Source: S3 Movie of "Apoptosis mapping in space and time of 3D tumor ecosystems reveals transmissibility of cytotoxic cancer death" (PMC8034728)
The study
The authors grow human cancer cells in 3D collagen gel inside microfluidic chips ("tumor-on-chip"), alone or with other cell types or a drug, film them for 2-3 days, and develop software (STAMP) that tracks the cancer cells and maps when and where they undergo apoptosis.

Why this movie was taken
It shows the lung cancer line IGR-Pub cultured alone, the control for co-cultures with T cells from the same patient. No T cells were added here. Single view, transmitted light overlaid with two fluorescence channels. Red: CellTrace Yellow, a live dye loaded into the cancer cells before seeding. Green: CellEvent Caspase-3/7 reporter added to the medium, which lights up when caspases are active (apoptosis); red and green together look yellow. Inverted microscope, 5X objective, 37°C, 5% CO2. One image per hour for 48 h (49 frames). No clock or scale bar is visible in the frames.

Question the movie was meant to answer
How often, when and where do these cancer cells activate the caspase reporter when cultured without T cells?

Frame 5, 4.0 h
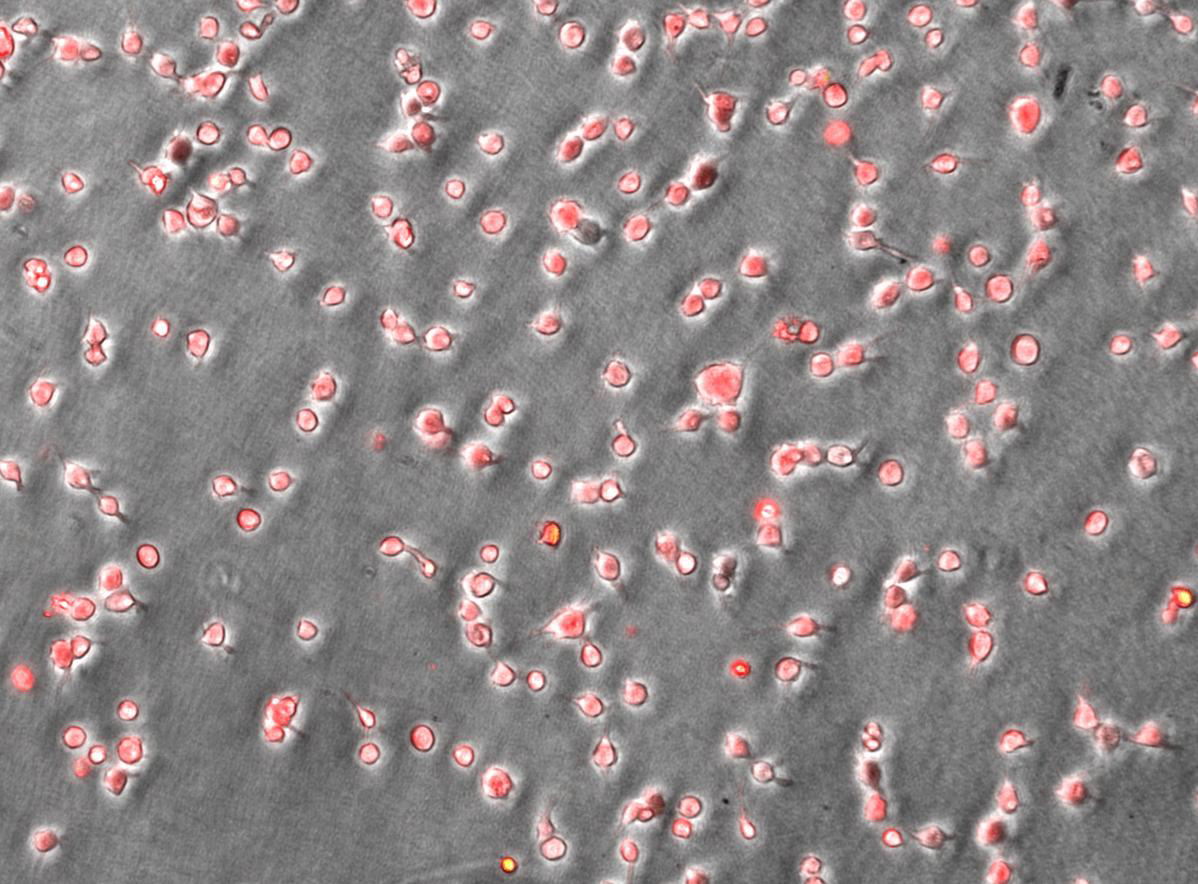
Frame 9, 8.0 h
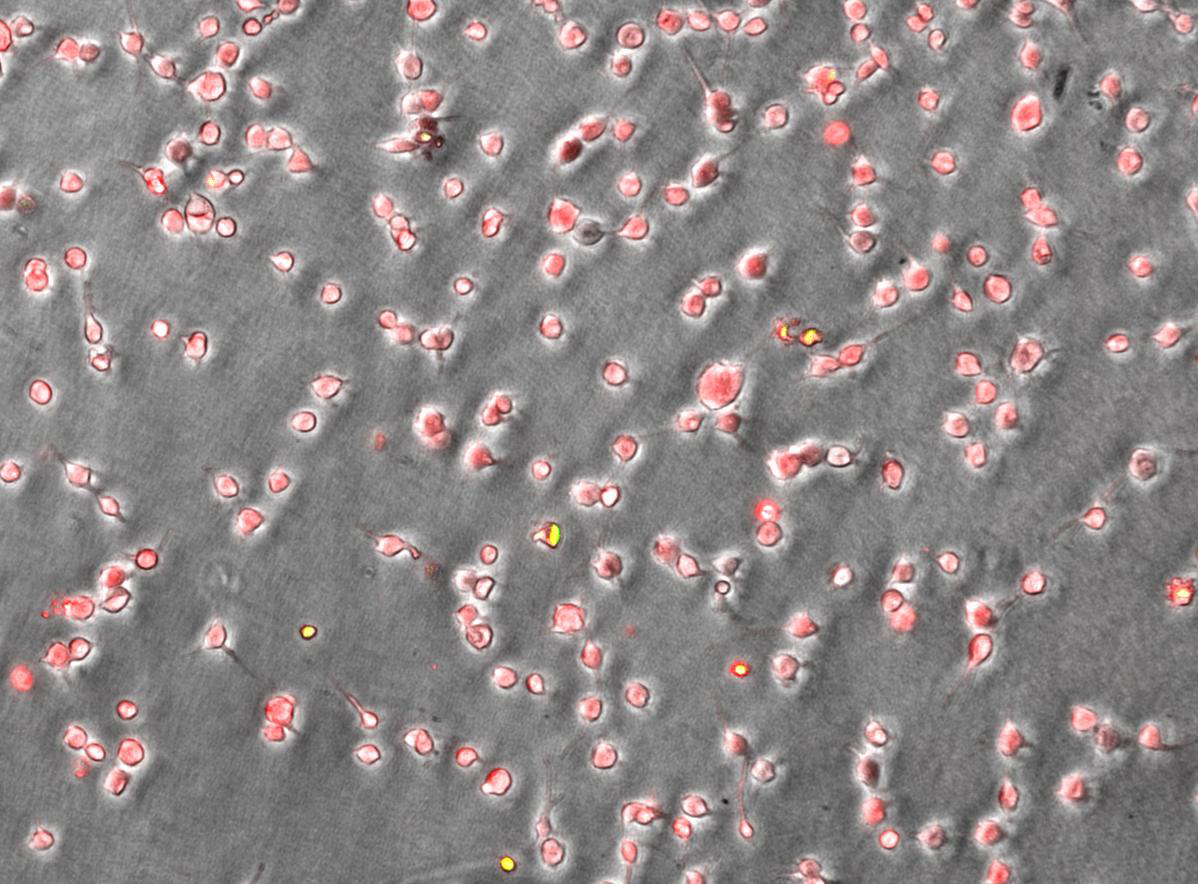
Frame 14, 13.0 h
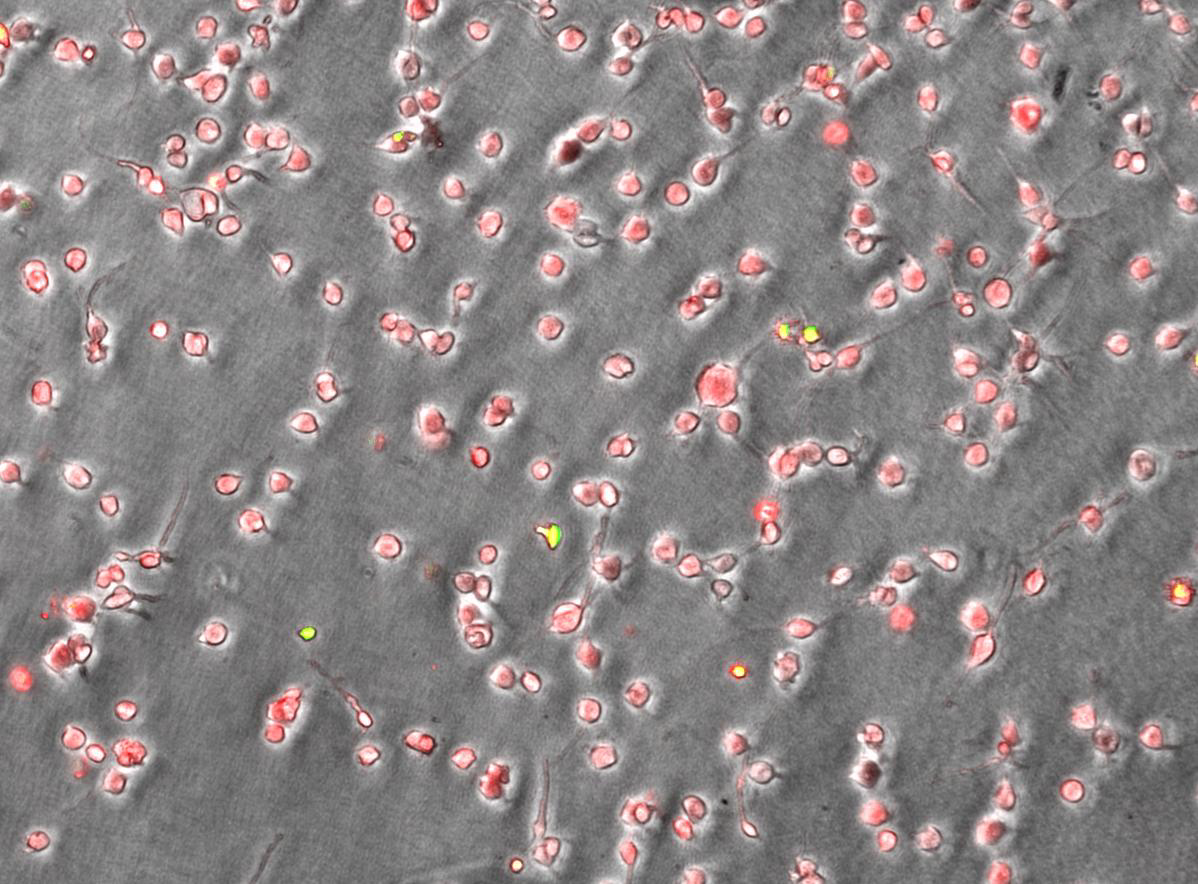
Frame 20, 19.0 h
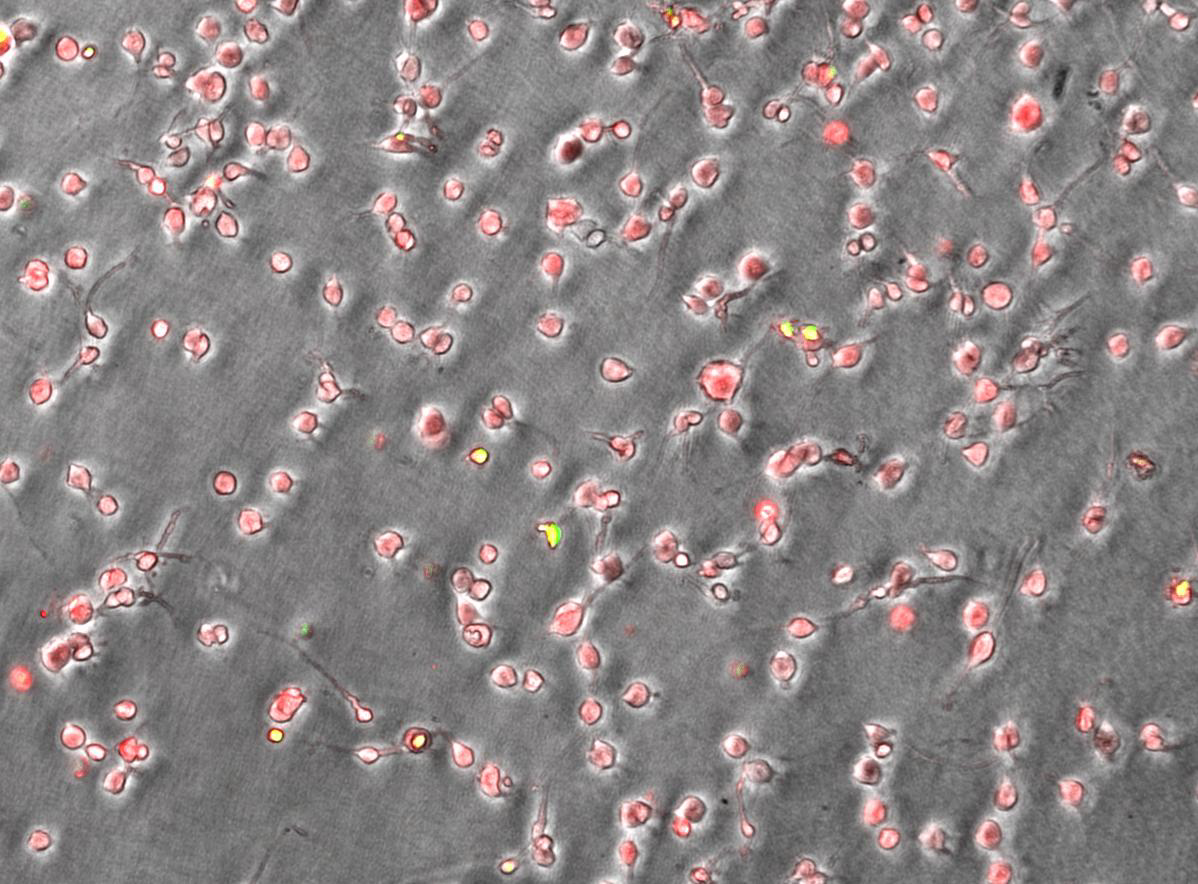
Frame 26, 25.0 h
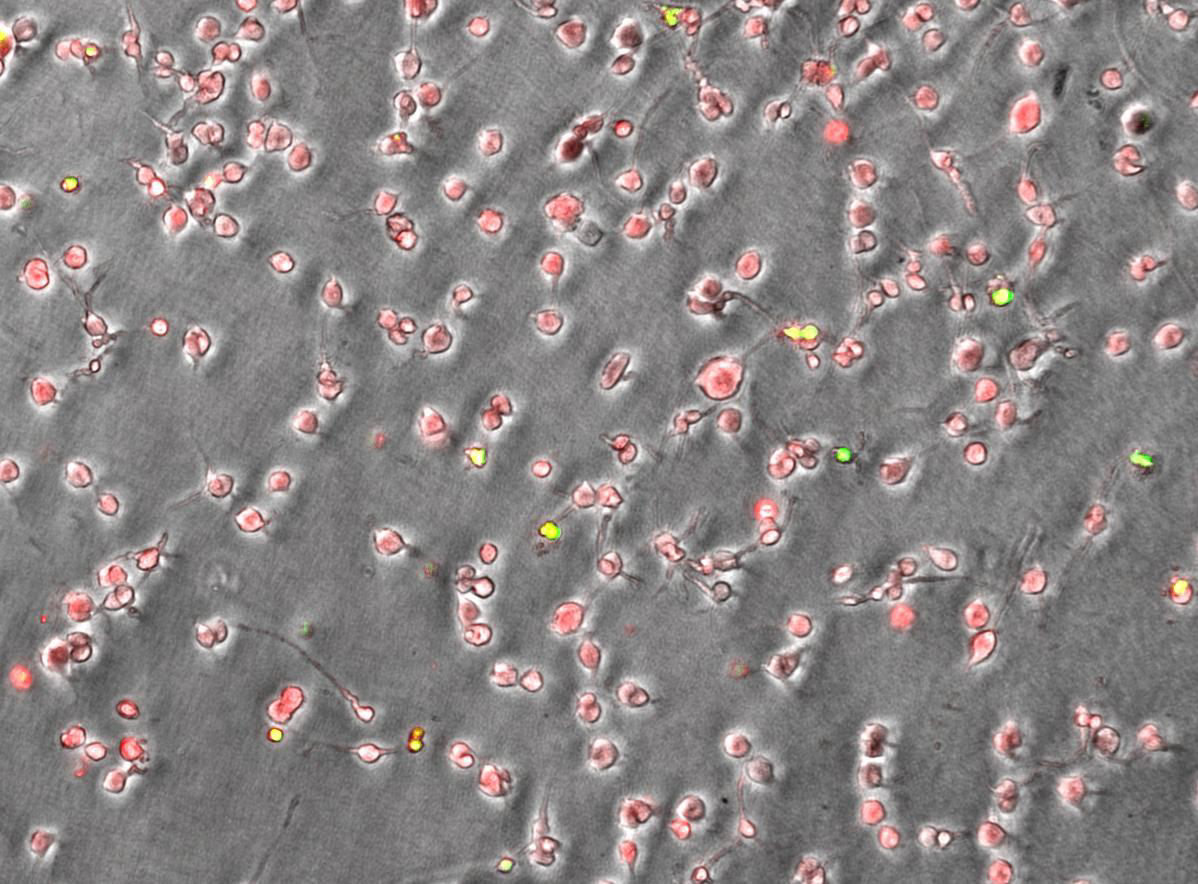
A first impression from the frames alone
The giant cell rounds like a cell entering mitosis, then starts caspase signal in one off-centre patch. The cell is spread at 41 h with its process out. At 42 h it is a smooth, dark-edged sphere without reporter. At 43 h it is blebbing with one bright off-centre reporter patch, and by 46 h the signal fills a shrunken body. Most other dying cells shrink and become irregular first; smooth rounding here precedes dividing cells. A possibly polyploid cell may have tried mitosis and died in it. The patch could instead be one nucleus of several activating first, or an engulfed corpse. This would link part of the background death to failed division rather than culture stress.

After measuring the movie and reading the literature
Giant cancer cell rounds up, then dies
One very large lung cancer cell became a smooth ball for one hourly picture and then switched on a cell-death signal in one spot; 6 of 27 other dying cells in the film also became smooth balls just before the signal, so the film does not show that it died while trying to divide.

Mitosis itself could not be tested here: the movie has no DNA or nuclear label and one image per hour. What follows concerns one giant cell and its comparison with other cells in the same field.

Seen. In this T-cell-free culture one cell, three to four times the usual area, stays alive for 42 h, angular with a process in the later frames. At 42 h it is a smooth, dark-rimmed sphere without reporter; at 43 h it blebs and carries a single off-centre caspase patch; by 46-48 h signal fills a shrinking body. No repeated frame, jump or incoming corpse explains it.

Is the rounding special? The first reader argued that smooth rounding marks dividing cells and that most dying cells become irregular first. The second half is partly right: 21 of 27 other dying cells lacked a smooth dark rim one frame before reporter. But 6 of 27 had it (4 of 25 when two cells chosen by a rounding detector are left out). The first half is not borne out: 0 of 7 splits had it one frame before, and 2 of 7 within three frames, against 9 of 28 deaths. Numbers are small, the score depends on the mask, and with a tighter mask the giant itself fails. A separate detector found nine abrupt roundings; five led to reporter, the giant included, and four did not. Rounding precedes death, division or neither, so it cannot identify mitosis.

One ordinary-sized cell, (203,200), resembles the giant: irregular, then round and dark-rimmed, then off-centre green within an hour. It loses 35% of its area while rounding, the giant only 15%, a difference that leans towards the mitotic reading.

Is the patch special? Its offset is within the range of 26 onsets. The reporter binds DNA once cleaved (established knowledge), so a patch over a nucleus is expected; that this patch is a nucleus is inferred.

In S4, two cancer cells show a sphere, then elongation or splitting, then reporter. T cells are present there, so this shows possibility only.

The source paper's passages and Figs 3, 4, 6 and S2 report death rates and maps, not cell size, rounding or mitosis. The nearest opened paper, PMC10614354, already suggests rounding of giant cells as part of programmed death. What is left is one live example.

Best account: ordinary apoptosis of one large cell, about 65%; death in attempted mitosis, about 25%. Cause of death is untested. A DNA label filmed every 5 minutes would decide.

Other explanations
1. Attempted mitosis, then death during or soon after: about 25%. For: very large; abrupt rounding with only 15% area loss; splits at (866,767) f23 and (127,708) f27 follow a dark sphere by two frames; S4 has a sphere at f20, elongated at f21, two-lobed with green in one lobe at f22, and a sphere at f39 that splits at f40 with reporter by f43, with T cells present. Against: 0 of 7 splits have the dark sphere one frame before; no furrow. The giant's 42 h without division is uninformative, as the paper gives doubling of about 5 days. Not testable here.
2. One of several nuclei lighting first: compatible with either reading; nuclear number not visible, not testable here.
3. Engulfed or overlying corpse: about 7%. Against: no earlier green object moved there and signal fills the whole giant. A neighbour dying in the same hour cannot be excluded without a z-stack.
4. Focus or display artefact: about 3%. Neighbours look unchanged at f43 and the outcome is progressive.

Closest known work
Nearest opened: PMC10614354 (passages). Spontaneous and vinblastine-increased death in 2-64c NIH/3T3-derived cells; apoptosis in 2c, 4c and 8c, autophagic-like death in 12-24c; rounding after branch retraction in giant cells is suggested as possibly part of programmed death, and the authors call for time-lapse. What is left as new: one live example of an untreated giant lung cancer cell rounding and turning caspase-reporter positive. Ploidy and cause are not shown.
PMC11084142 (opened, passages): HCT116 death in mitosis versus interphase under microtubule drugs, live imaging; differs in drug and line.
PMC6199859 (opened, passages): staurosporine-made giant polynucleated A549 cells, time-lapse, no annexin V signal; differs in drug and no giant-cell apoptosis reported.
PMC9957731 (opened, passages): spindle and nuclear imaging of giant cells in ovarian organoids; no caspase death in the passages read.
PMC12877012 (opened, passages): rounding, blebbing and caspase-3 as apoptotic features; stressed photoreceptor cells.
PMC4868679 (abstract opening only): mitotic apoptosis versus slippage under taxol.

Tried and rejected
Colour-excess maps for patch shape: compressed chroma and saturation, outline not used. Loose red-rise detector: 541 candidates, mostly movement. Strict rounding detector: recovers the giant but misses the known rounder (568,620), circularity 0.75 with its bleb, so 5 of 9 is not a rate. Smooth-rim score: threshold-sensitive, the giant passes with the looser mask only; splits were picked by eye and two by the detector. Largest-area sorting in S4, S1, S2 mostly found clumps. Earlier wording that the first reader's contrast fails and that (203,200) repeats the giant exactly was too strong and is withdrawn.

